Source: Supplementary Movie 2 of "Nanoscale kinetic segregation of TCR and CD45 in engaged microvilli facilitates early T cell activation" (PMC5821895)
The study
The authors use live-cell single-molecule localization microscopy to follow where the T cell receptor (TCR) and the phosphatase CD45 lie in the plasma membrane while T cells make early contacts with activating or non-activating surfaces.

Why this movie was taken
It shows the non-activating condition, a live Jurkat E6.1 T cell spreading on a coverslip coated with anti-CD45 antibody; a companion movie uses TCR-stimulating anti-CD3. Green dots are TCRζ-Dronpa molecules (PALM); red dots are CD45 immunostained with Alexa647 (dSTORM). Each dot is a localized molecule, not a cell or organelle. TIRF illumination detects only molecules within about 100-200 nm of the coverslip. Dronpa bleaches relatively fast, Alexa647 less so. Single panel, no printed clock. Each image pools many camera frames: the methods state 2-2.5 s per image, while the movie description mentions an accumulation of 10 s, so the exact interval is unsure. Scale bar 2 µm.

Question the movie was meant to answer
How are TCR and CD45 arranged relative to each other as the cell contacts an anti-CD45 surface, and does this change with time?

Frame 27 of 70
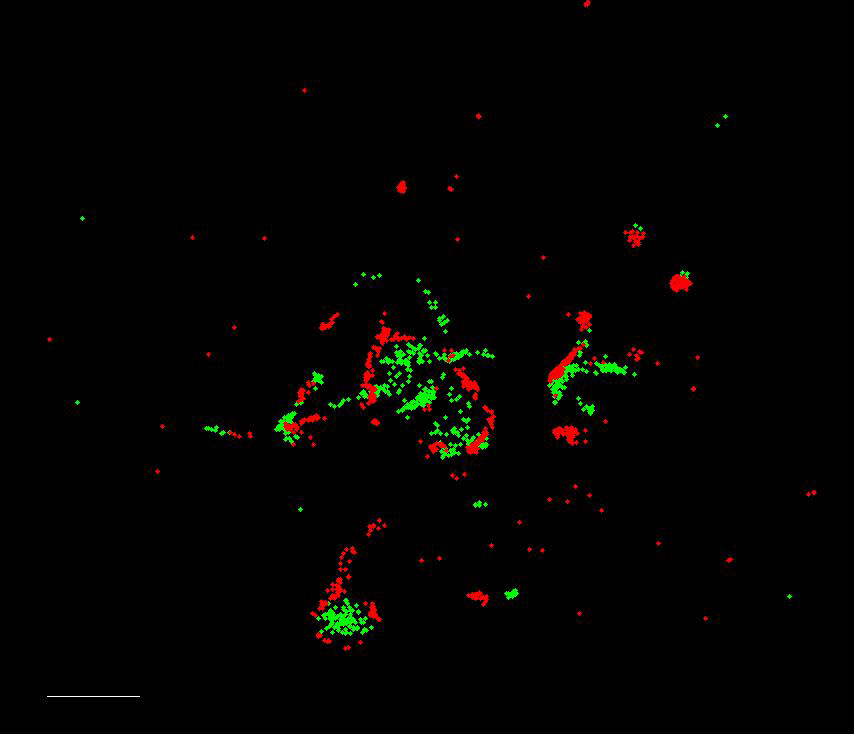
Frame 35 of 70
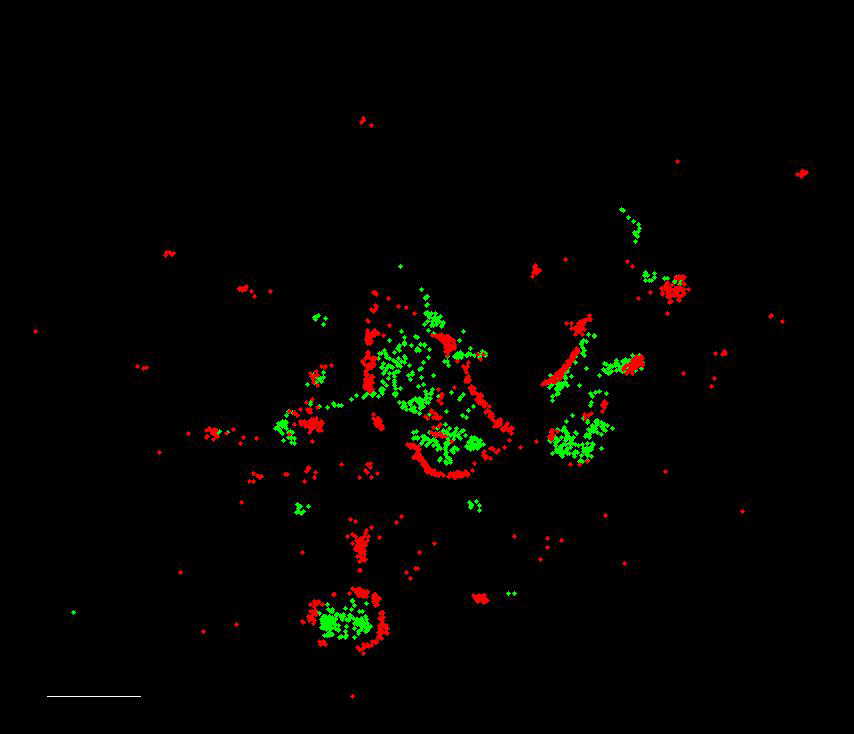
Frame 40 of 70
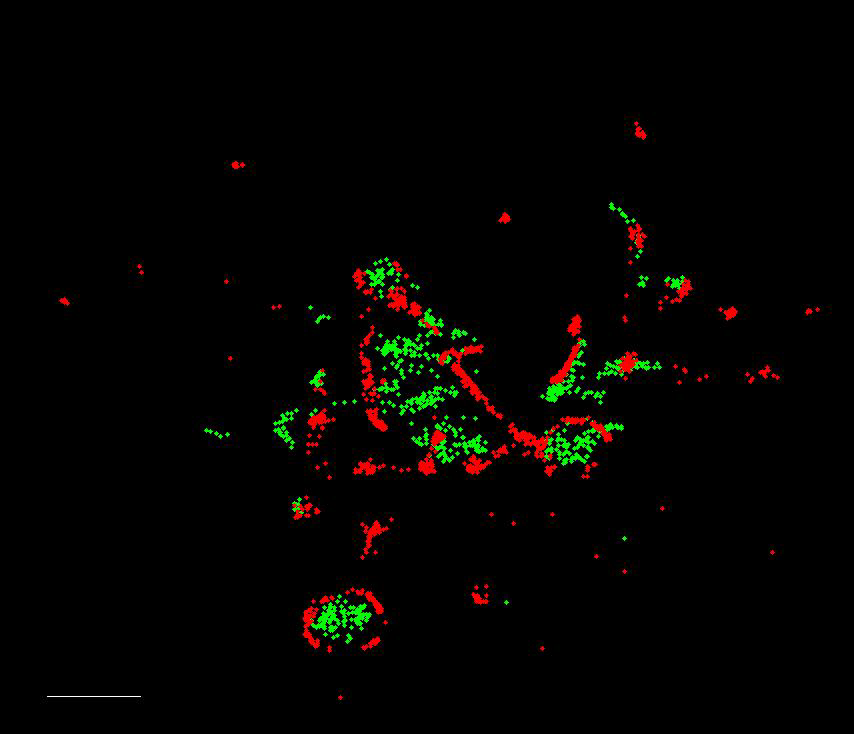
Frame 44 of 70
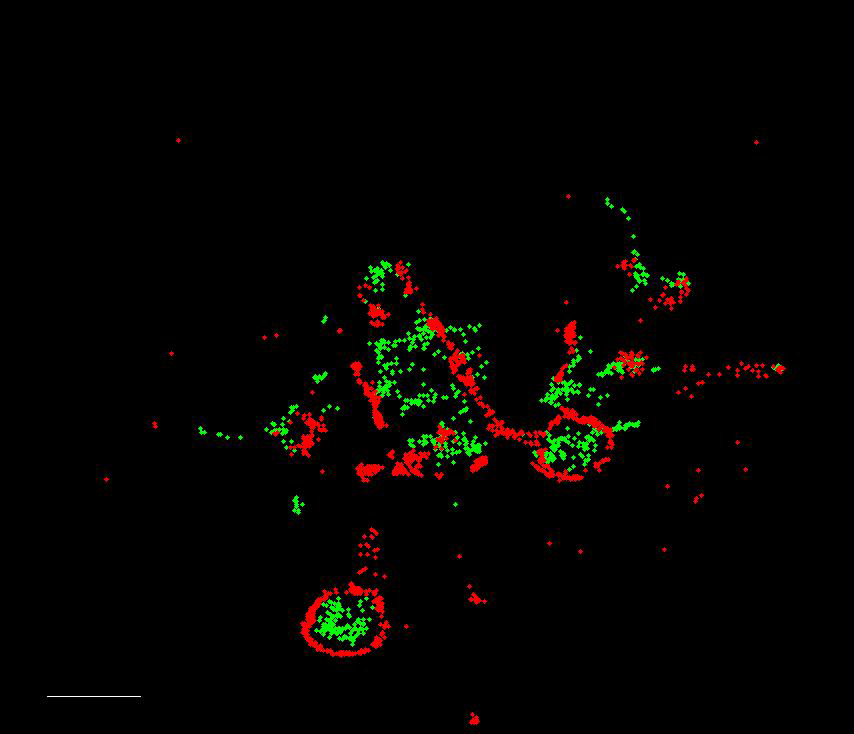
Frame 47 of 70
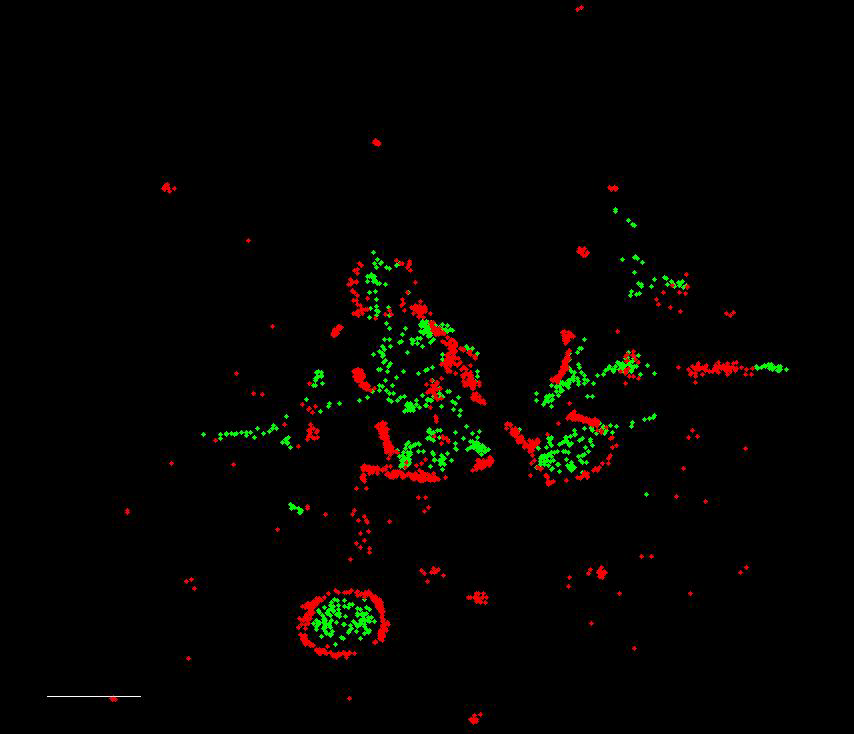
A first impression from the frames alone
The empty cores might hide unlabelled CD45 captured by the glass. Seen: labelled CD45 is almost absent from both TCR cores while it is abundant in their rims. Known from the setup: CD45 was detected with a labelled antibody on a glass surface that also carries anti-CD45. Inference: labelled molecules may be less able to bind the coverslip and may be taller because of the antibody, so they could be excluded preferentially while unlabelled CD45 sits in the core. The ring would then show sorting of one CD45 subpopulation rather than of all CD45. This would change the biological reading, because a TCR core full of CD45 is not phosphatase-poor.

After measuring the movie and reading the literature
CD45-poor cores are real; hidden CD45 untested
In one cell on anti-CD45 glass, antibody-labelled CD45 is nearly missing from one small T cell contact's core and reduced 5- to 8-fold in two others, but nothing in the movie can show whether unlabelled CD45 is there, and this labelling doubt was already raised in the paper's published peer review.

What cannot be tested comes first: no signal in these movies reports unlabelled CD45, so the idea that it fills the TCR cores is neither supported nor refuted here. Tagged, antibody-free CD45 on anti-CD45 glass would decide, and I found no such experiment in the paper.

What is seen: in one Jurkat cell on anti-CD45 glass, labelled CD45 is depleted from TCR cores in 3 of 3 contacts, to very different degrees. In the lower contact the core holds 0.3-2% of the rim's CD45 density, depending on the mask. The central and right contacts keep 21% and 12%, with CD45 inside in 36 of 39 and 18 of 31 frames. So 'almost absent' fits one contact. Movie 4 shows largely the same lower contact, not a repeat. Its first six frames contain CD45 throughout the TCR area and do not match Movie 2, which I cannot explain.

The premise of the idea is sound. Cells carried mouse anti-CD45 plus an anti-mouse secondary before meeting mouse anti-CD45. A reviewer asked how the coat could bind such CD45; the authors answered that staining may not saturate and the rest binds the coat. A later study found about half as much pre-bound label at the contact on anti-CD45 as on poly-lysine.

The idea is not needed, however. A CD45-poor interior also forms on anti-CD3 glass, though less completely in the one contact measured (28%). The paper reports segregation on anti-CD11a, with one conjugated antibody on anti-CD3 and with staining after fixation on anti-CD11a. Tagged CD45 is excluded at CAR T contacts. None used anti-CD45 glass.

Several results cut against my reading. Depletion was deeper on anti-CD45 than on anti-CD3, as added sorting by the coat would give, although one expanding contact is a poor control. The paper's own statistics say segregation is weaker on anti-CD45, and in fixed cells at 4 minutes TCR and CD45 there are mildly co-clustered (Fig. 6f), so the ring may be transient. Labelled CD45 may even bind the coat through its secondary; its pattern persisted longer on anti-CD45.

I put general exclusion at about 58% and a core of unlabelled CD45 at about 15%. The ring is the paper's published result, and the labelling doubt is in its peer review. What remains is a caution for this surface: 'no labelled CD45' is not proof of 'no CD45'.

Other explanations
1. Unlabelled CD45 captured in the core (first reader), about 15%. For: authors say staining may not saturate and free CD45 binds the coat; in PMC7991639 pre-labelled cells had 5.69 ± 1.98% of label at the contact on anti-CD45 glass vs 12.33 ± 3.83% on poly-lysine, with the same clone, as competition would predict; deeper depletion on anti-CD45 here. Against: no signal reports unlabelled CD45; that study's authors read their low values as fast exchange and mild affinity; the source's model puts the CD45/anti-CD45 bond at 30-40 nm and the TCR membrane at 13 nm, though those are inputs.
2. Labelled CD45 CAN bind the coat, opposite to the premise, about 12%. Goat anti-mouse IgG1 could bridge to the mouse coat. Coarse CD45 pattern persistence was greater on anti-CD45 (2.43 to 1.98, lags 1-10) than anti-CD3 (2.03 to 1.31); confounded by contact growth, one contact each.
3. Labelled CD45 captured early in the core then bleached (reviewer), about 7%. For: Movie 4 f1-6 has 30-83 CD45 dots in the hull, 2 at f7. Against: no CD45 in the Movie 2 core at f19-24.
4. Label height alone excludes labelled CD45 without capture, about 5%. Against: single-primary and post-fixation controls on other coats.
5. Drawing or processing artefact, about 3%. Against: occlusion arithmetic; Movie 4.

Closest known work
Nearest: PMC5821895 (source, opened), same experiment and same labelling objection in its peer review; left over is only the untested consequence that the core may hold unlabelled CD45.
PMC7991639 (opened): labelling before or after seeding on anti-CD45 coat, same clone; bulk fluorescence, no TCR map or nanoscale core.
PMC7618792 (passages opened): Fab-labelled CD45 excluded at antibody contacts; surface does not bind CD45.
PMC13187322 (passages opened): CRISPR-tagged CD45 excluded at CAR T protrusion contacts; not anti-CD45 glass, not TCR.
PMC8222282 (passages opened): antibody-labelled CD45 depleted at microvillus tips; no anti-CD45 coat.
PMC8488633 (passages opened): CD45-depleted close contacts on bilayers.
PMC5900011 (abstract only).
Chang et al. 2016, cited for segregation on non-activating surfaces, was not opened (not returned by the searches).

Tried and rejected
Nearest-neighbour test with random-label null (0.000 vs about 0.03) rejected: a 5-px dot is wider than the 60 nm limit at 21.5 nm/px and the dot finder undercounts merged dots, so zero was partly forced. Density column of a check rejected (area floored at 1 µm2); counts kept. First registration failed on an empty frame; redone in a check. Single-pixel coincidence is too weak to test overlapping frames. Movie 4 rejected as an independent repeat: 32 of 50 frames match Movie 2 at an 18-frame offset (correlation 0.675 vs 0.544 at 2-3 frames off). Its frames 1-6 do not match Movie 2 f19-24 (at most 7% of dots within 60 nm vs 39-51% later); unexplained. Earlier by-eye claim that the anti-CD3 interiors are equally empty was withdrawn: measured 0.28, not 0.02. Draw order was not determined; Movie 1 was not quantified.

